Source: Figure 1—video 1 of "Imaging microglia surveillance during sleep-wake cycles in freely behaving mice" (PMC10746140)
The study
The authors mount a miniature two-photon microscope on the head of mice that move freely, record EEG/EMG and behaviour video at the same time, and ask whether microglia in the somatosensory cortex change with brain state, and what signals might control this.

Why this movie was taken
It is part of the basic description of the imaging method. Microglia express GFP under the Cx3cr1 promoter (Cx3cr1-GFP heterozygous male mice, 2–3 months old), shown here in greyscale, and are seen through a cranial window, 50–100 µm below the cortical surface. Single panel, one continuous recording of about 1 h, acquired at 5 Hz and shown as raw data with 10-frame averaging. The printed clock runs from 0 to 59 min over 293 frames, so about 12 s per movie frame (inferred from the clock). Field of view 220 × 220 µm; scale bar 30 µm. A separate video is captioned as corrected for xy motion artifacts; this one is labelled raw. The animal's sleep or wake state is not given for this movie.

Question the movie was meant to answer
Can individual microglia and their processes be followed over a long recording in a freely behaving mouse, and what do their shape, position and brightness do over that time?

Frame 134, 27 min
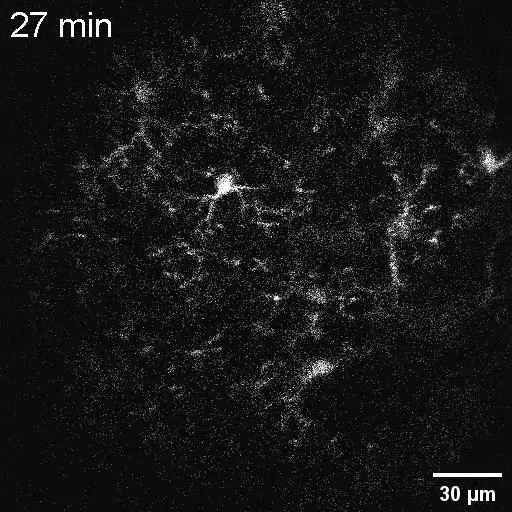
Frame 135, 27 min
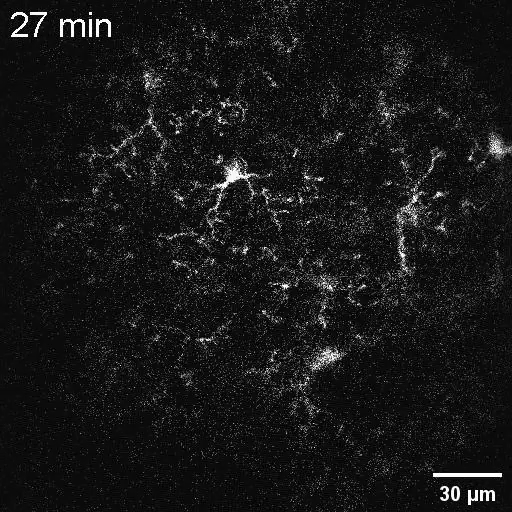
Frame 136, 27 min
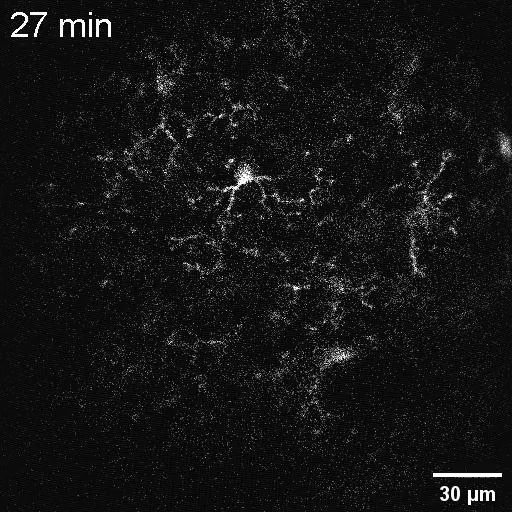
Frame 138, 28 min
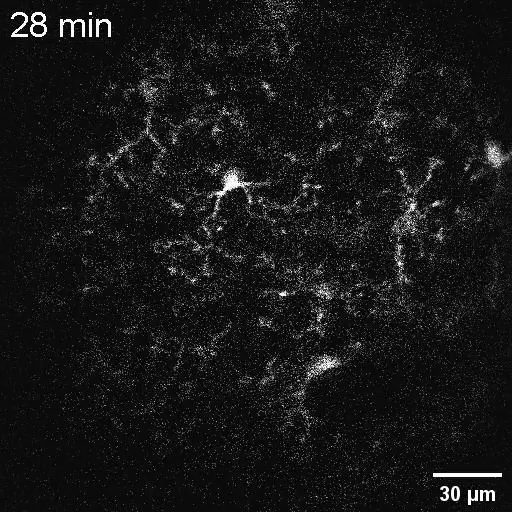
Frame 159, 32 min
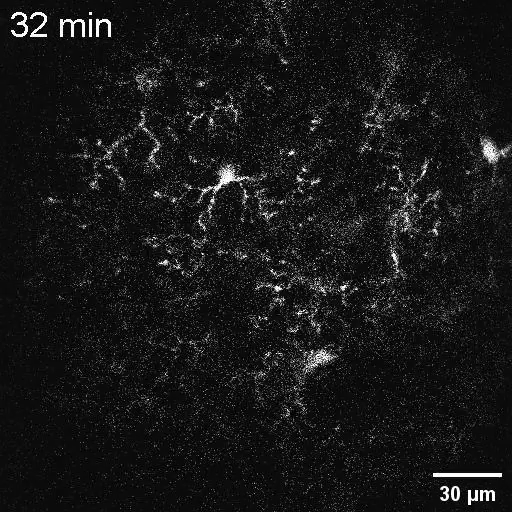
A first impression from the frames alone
Transient beaded bridge spanning two microglial territories just after a burst of movement. Seen: at about 28–30 min an almost straight beaded strand, best in frame 142, runs from a branch point on the compact cell's descending process to near the below-centre soma, a span of roughly 50 µm. By about 32 min it is patchy, and its later part swells and disconnects. Established: microglia normally keep separate territories and avoid each other's processes; intercellular nanotube-like links have been described in other microglial preparations. Inference: this could be a boundary-testing twig, a real cell–cell link, or two processes aligned in projection. Several beads were visible before the strand, so focus change right after the 26–28 min displacement is a strong alternative.

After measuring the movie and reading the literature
Apparent bridge between two microglia keeps gaps
A beaded line that seems to join two brain immune cells for about two minutes is made of short pieces that brighten at different times with two dark gaps, so it fits ordinary branch movement or a small depth change better than a real bridge, which this single-plane movie cannot settle.

The test that would decide this, a volume showing whether the two cells meet in depth, cannot be run: the movie is one plane, one colour, one event. What follows concerns that single strand.

Neighbouring microglia usually hold separate territories, so a strand from one cell's branch to another's body would matter if it were one structure. After registration it is visible from about frame 138 over some 53 um, in the raw and the corrected version of the recording. It is not noise or a registration error.

It does not behave as one bridge. Beads at 10-17 and 25-30 um were there beforehand. The stem from the compact cell lit up at frames 133-137, a piece at 36-39 um at 138, and the piece beside the soma at 141. Two notches remained: in 0 of 14 frames from 138 to 151 were both brighter than the 75th percentile of random places, even in a wide corridor. They sat at background level, so a very thin link could be missed. The stem also outlasted the rest, to about frame 180.

Some measurements lean the other way. End-to-end connectivity was the highest of 46 windows at this time, near the 90th-95th percentile of random pairs, although far below a known continuous process. Brightness gain at frame 138 was also synchronous across the far field, at the 99th percentile. The frames just before were blurred by the animal's movement, which can produce such a gain, but a depth step would too.

When the blurred frames are skipped, the change is local: high in the strand box, low around it, within the usual range far away. Field-wide depth proxies returned to their earlier course, and the last piece appeared after the movement ended. This argues against a lasting shift of the whole plane, not against a small local tilt. One tip crossing from cell to cell is excluded in practice, because the middle was there first.

My reading, at about 60%, is that twigs and existing beads lined up in projection during ordinary surveillance. Local depth change is the main rival, about 28%. True contact is about 6%.

The passages of the source paper that I read describe incessant extension and contraction in stable territories and no bridge; the figures opened do not plot one. The nearest opened result, PMC8527836, saw microglia connect, pass cargo and separate after alpha-synuclein injection. Nothing established here adds to it.

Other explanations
1. Local focus or tilt change around the displacement, about 28%. FOR: synchronous far-field gain at frame 138 (99th percentile) with few losses (1st percentile); pieces switch on in or just after frames 130-137; slow drift over the hour (compact soma local mean 100 at frame 100, 63 at frame 200). AGAINST a lasting whole-field shift: skipping the blurred frames, far gain is only 87th and loss 59th percentile, while the same measure peaks at frame 183, so it can detect a large change; PC2 returns from 537-606 (frames 136-137) to about 890-950; field correlation 0.85 across the burst, like its neighbours; the soma-side piece starts at 141, after motion. A small local tilt is not excluded.

2. One tip advancing the whole way, under 2%. The middle beads predate the ends, and 50 um in about 100 s would need about 30 um/min.

3. Real cell-cell contact or nanotube-like link, about 6%. FOR: peak connectivity and template score at this time. AGAINST: 0 of 14 frames with both notches lit. A sub-detection link is not excluded.

4. Noise, compression or registration artefact, about 2%: the strand is in both movie versions and many single frames.

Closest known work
PMC8527836 (opened, passages read) is nearest: in living Cx3cr1-GFP mouse cortex, microglia near injected alpha-synuclein extended processes to neighbours, connected, transferred cargo and disconnected. Same: neighbouring GFP microglia in mouse cortex, two-photon imaging, transient apparent connection. Different: injected aggregates, 3D reconstruction and cargo; here no injection, no cargo, no z data, and persistent notches. Left as new: nothing established; only the possibility of such a contact without injected aggregates.

PMC10746140 (source, opened): ordinary extension and retraction in the same preparation, which covers my best reading.

PMC5783715 (opened, passages only): extensions and retractions in vivo over 5 min; warns that pixel overlap in projections confounds surveillance.

PMC6513965 (opened, passages only): two-photon process motility; nothing on links in those passages.

PMC12002979 and PMC10604474: search openings only (nanotube co-culture protocol; review). Searches for contact in healthy cortex gave no nearer match.

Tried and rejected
Registration first failed on a library argument, rerun in a check. The straight-line search reached 1.0 in all 36 windows, so it cannot rank this strand. The random-path test and the strand-box percentile are biased by post-hoc choice. An adjacent-window step test found field-wide gain at frame 138, against my reading; because its earlier window holds blurred frames 136-137 it cannot separate depth change from recovery of sharpness, so I also used windows that skip the burst. Whole-field correlation and PCA miss small local tilt. Bottleneck values follow local background subtraction, so negative means below local average, not absent fluorescence. Onset fits assume one step. The deciding tests, z volumes and two-colour labelling, cannot be run.

